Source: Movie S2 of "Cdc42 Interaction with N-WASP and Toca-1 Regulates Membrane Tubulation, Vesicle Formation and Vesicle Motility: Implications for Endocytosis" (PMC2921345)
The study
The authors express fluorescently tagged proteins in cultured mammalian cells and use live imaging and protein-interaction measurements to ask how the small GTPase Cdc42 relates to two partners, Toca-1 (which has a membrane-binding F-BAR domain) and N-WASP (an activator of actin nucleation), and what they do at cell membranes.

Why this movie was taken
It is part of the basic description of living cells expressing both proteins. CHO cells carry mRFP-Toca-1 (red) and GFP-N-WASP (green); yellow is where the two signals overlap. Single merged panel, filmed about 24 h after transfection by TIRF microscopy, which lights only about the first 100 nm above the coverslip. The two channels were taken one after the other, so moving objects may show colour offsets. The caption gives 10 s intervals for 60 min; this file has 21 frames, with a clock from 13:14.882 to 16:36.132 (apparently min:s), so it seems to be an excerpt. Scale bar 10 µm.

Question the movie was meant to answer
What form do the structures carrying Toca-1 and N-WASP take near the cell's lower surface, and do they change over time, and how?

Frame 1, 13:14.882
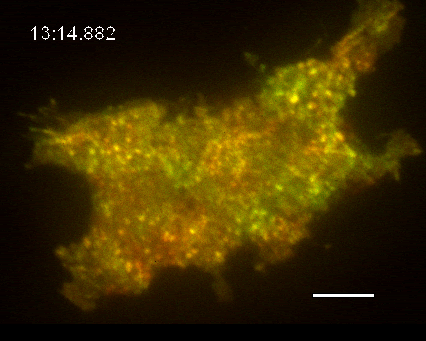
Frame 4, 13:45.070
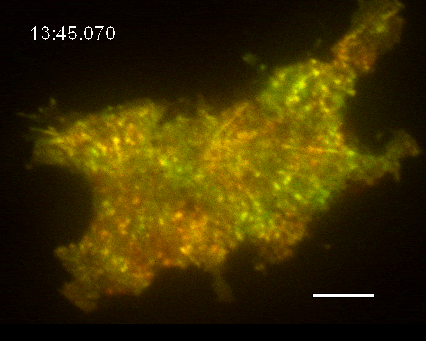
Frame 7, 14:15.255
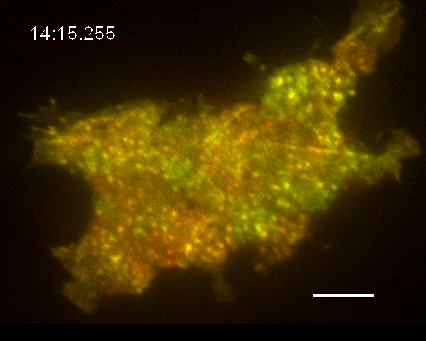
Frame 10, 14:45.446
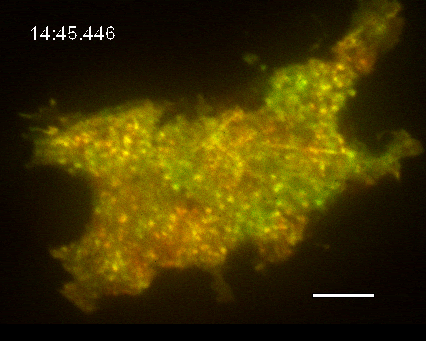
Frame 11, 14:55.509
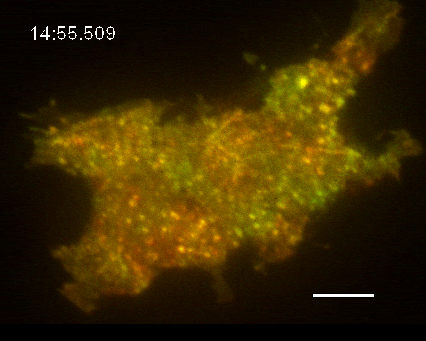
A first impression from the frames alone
A Toca-1/N-WASP filament grows inward, fragments and re-forms on the same line. The line extends from 13:24 to 13:55 at about 0.25 µm/s, breaks up, is continuous again at 14:25 and is still recognisable at 14:55. Recovery along one route suggests a lasting scaffold (microtubule, membrane tubule or actin bundle) whose coat or contact with the TIRF layer changes. The speed is compatible with microtubule-linked extension but does not identify it. If it is a coated tubule, that would be notable because overexpressed Toca-1 did not tubulate membrane in earlier reports, unlike its relatives; added N-WASP might change this.

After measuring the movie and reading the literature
Protein-coated line extends inward, gaps and refills
In one cell, one thin line carrying Toca-1 and N-WASP lengthens inward from near the cell edge, loses a short stretch for about 20 seconds and fills in again; the paper already shows a neighbouring line in the same cell forming, breaking and re-forming, and calls such lines membrane tubules.

What cannot be tested comes first: this movie has no membrane, tubulin or actin label and no deeper plane, so it cannot say what the line is made of or what moves it. The tests that could be run gave a mixed answer.

The upper line is real, and both proteins lie on it. Its inner end goes from 3.9 to 7.1, 8.4 and 11.0 um over frames 2-5, about 0.24 um/s, close to the first reader's 0.25. None of 600 random tracks inside the cell showed such stepwise growth, though the rule was written after seeing the line. Two things blur the start: in frame 1 the longest run already reaches 6.2 um, and the 4-8 um stretch lights up in one step.

The 'fragmentation' is smaller than described. In frames 6-7 about 1.5 um dims while the piece beyond stays bright in place; frame 8 is continuous again. The run shortens again at frames 10 and 12, so this may be a recurring local dimming or flicker near the detection limit. One object that stays continuous while its coat or height changes is the simplest account, but that is inference. A lasting scaffold is possible and not needed.

A second line, from the right margin, seems by eye to advance, but it fails the same growth test: it already spans 9 um in frame 1 and then varies irregularly. Inward growth is therefore 1 of 2 lines, in one cell.

The paper's Fig 1C a appears to be that second line in this very cell. Its drawing shows a line forming, partly breaking at 80 s, whole at 90-100 s and then falling apart. The text reports that N-WASP lets Toca-1 tubulate membrane, and that vesicles align into tubules and tubules return to vesicles. So the first reader's proposed novelty is the paper's main result. Stepwise inward growth of the upper line is not described in what I read or in Figs 1-3 and S1-S3.

That the line is a membrane tubule is supported by other cells: overlap with a plasma-membrane marker and PH probes, and no tubules with F-BAR mutants. Actin overlaps too, so an actin bundle is not excluded. Microtubule-driven elongation is known for other plasma-membrane tubules (PMC5537229) but is untested here. Repetition in the other movies could not be tested. Overall: a sound single observation, largely in the source paper, with one unreported detail that stands on one line.

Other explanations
These can overlap, so figures do not add to 100.
1. Vesicles align into a tubule (authors' account): about 30% for the upper line, more for the right-hand one. For: 10 s sampling, dense puncta, right line irregular, f1 run to 6.2 um. Against: little signal beyond 6 um on the upper track at f1-2.
2. An existing tubule or fibre enters the 100 nm TIRF layer: about 30% for apparent growth, higher for the gap. For: small vertical movement suffices; gap recurs. Against: stepwise advance and no whole-cell brightness or focus change at those frames. Needs a deeper channel; cannot be run.
3. Actin bundle decorated by N-WASP: about 15%. For: straight, starts at the margin, actin overlaps tubules. Against: both proteins present, F-BAR dependence in the paper, loss within about 3 min.
4. Microtubule beneath the tubule as driver: about 35%, compatible with any tubule reading. For: straightness and speed; other plasma-membrane tubules need microtubules and dynein (PMC5537229). Against: no tubulin label or nocodazole; refilling along one route needs no scaffold if the tubule never broke.
5. Noise, drift, bleaching or gain for the growth: under 3% (0 of 600 control tracks); for the gap about 15%.

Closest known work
Nearest: PMC2921345 (opened; the source). Same movie; a neighbouring line forms, breaks, re-forms and ends, read as aligning vesicles. Left as new: only that 1 line lengthens stepwise inward at about 0.24 um/s.
PMC5537229 (opened by search terms): plasma-membrane tubules elongated toward the cell centre along microtubules by dynein; different inducer, no Toca-1. It cites Day 2015 (Traffic), not opened.
PMC6549137 (opened by search terms): relatives CIP4 and FBP17 tubulate COS-7 cells and neurons; no Toca-1/N-WASP pair or growth measurement in the passages read.
PMC2744924 (opened by search terms): restates that FBP17 and CIP4 but not TOCA-1 cause tubules; worm TOCA-1/2 make tubular structures in fibroblasts; fixed cells.

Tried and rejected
Drift, duplicate frames and brightness steps as causes: rejected. My first claim that the right-hand line repeats the growth is withdrawn: measured on a corrected path it fails the rule; only by-eye advance remains. My first statement that no beads lie ahead is narrowed to beyond about 6 um. First right-hand path left the line inward of about 12 um. A half-maximum cell-edge trace was unstable and is not used. Automatic line finding in three movies was invalid: it locked onto the scale bar, then onto margins and chained puncta, missing the known line. Channel independence is incomplete. Searches gave no live measurement of Toca-1 tubule growth; open papers only, so not proof of absence.

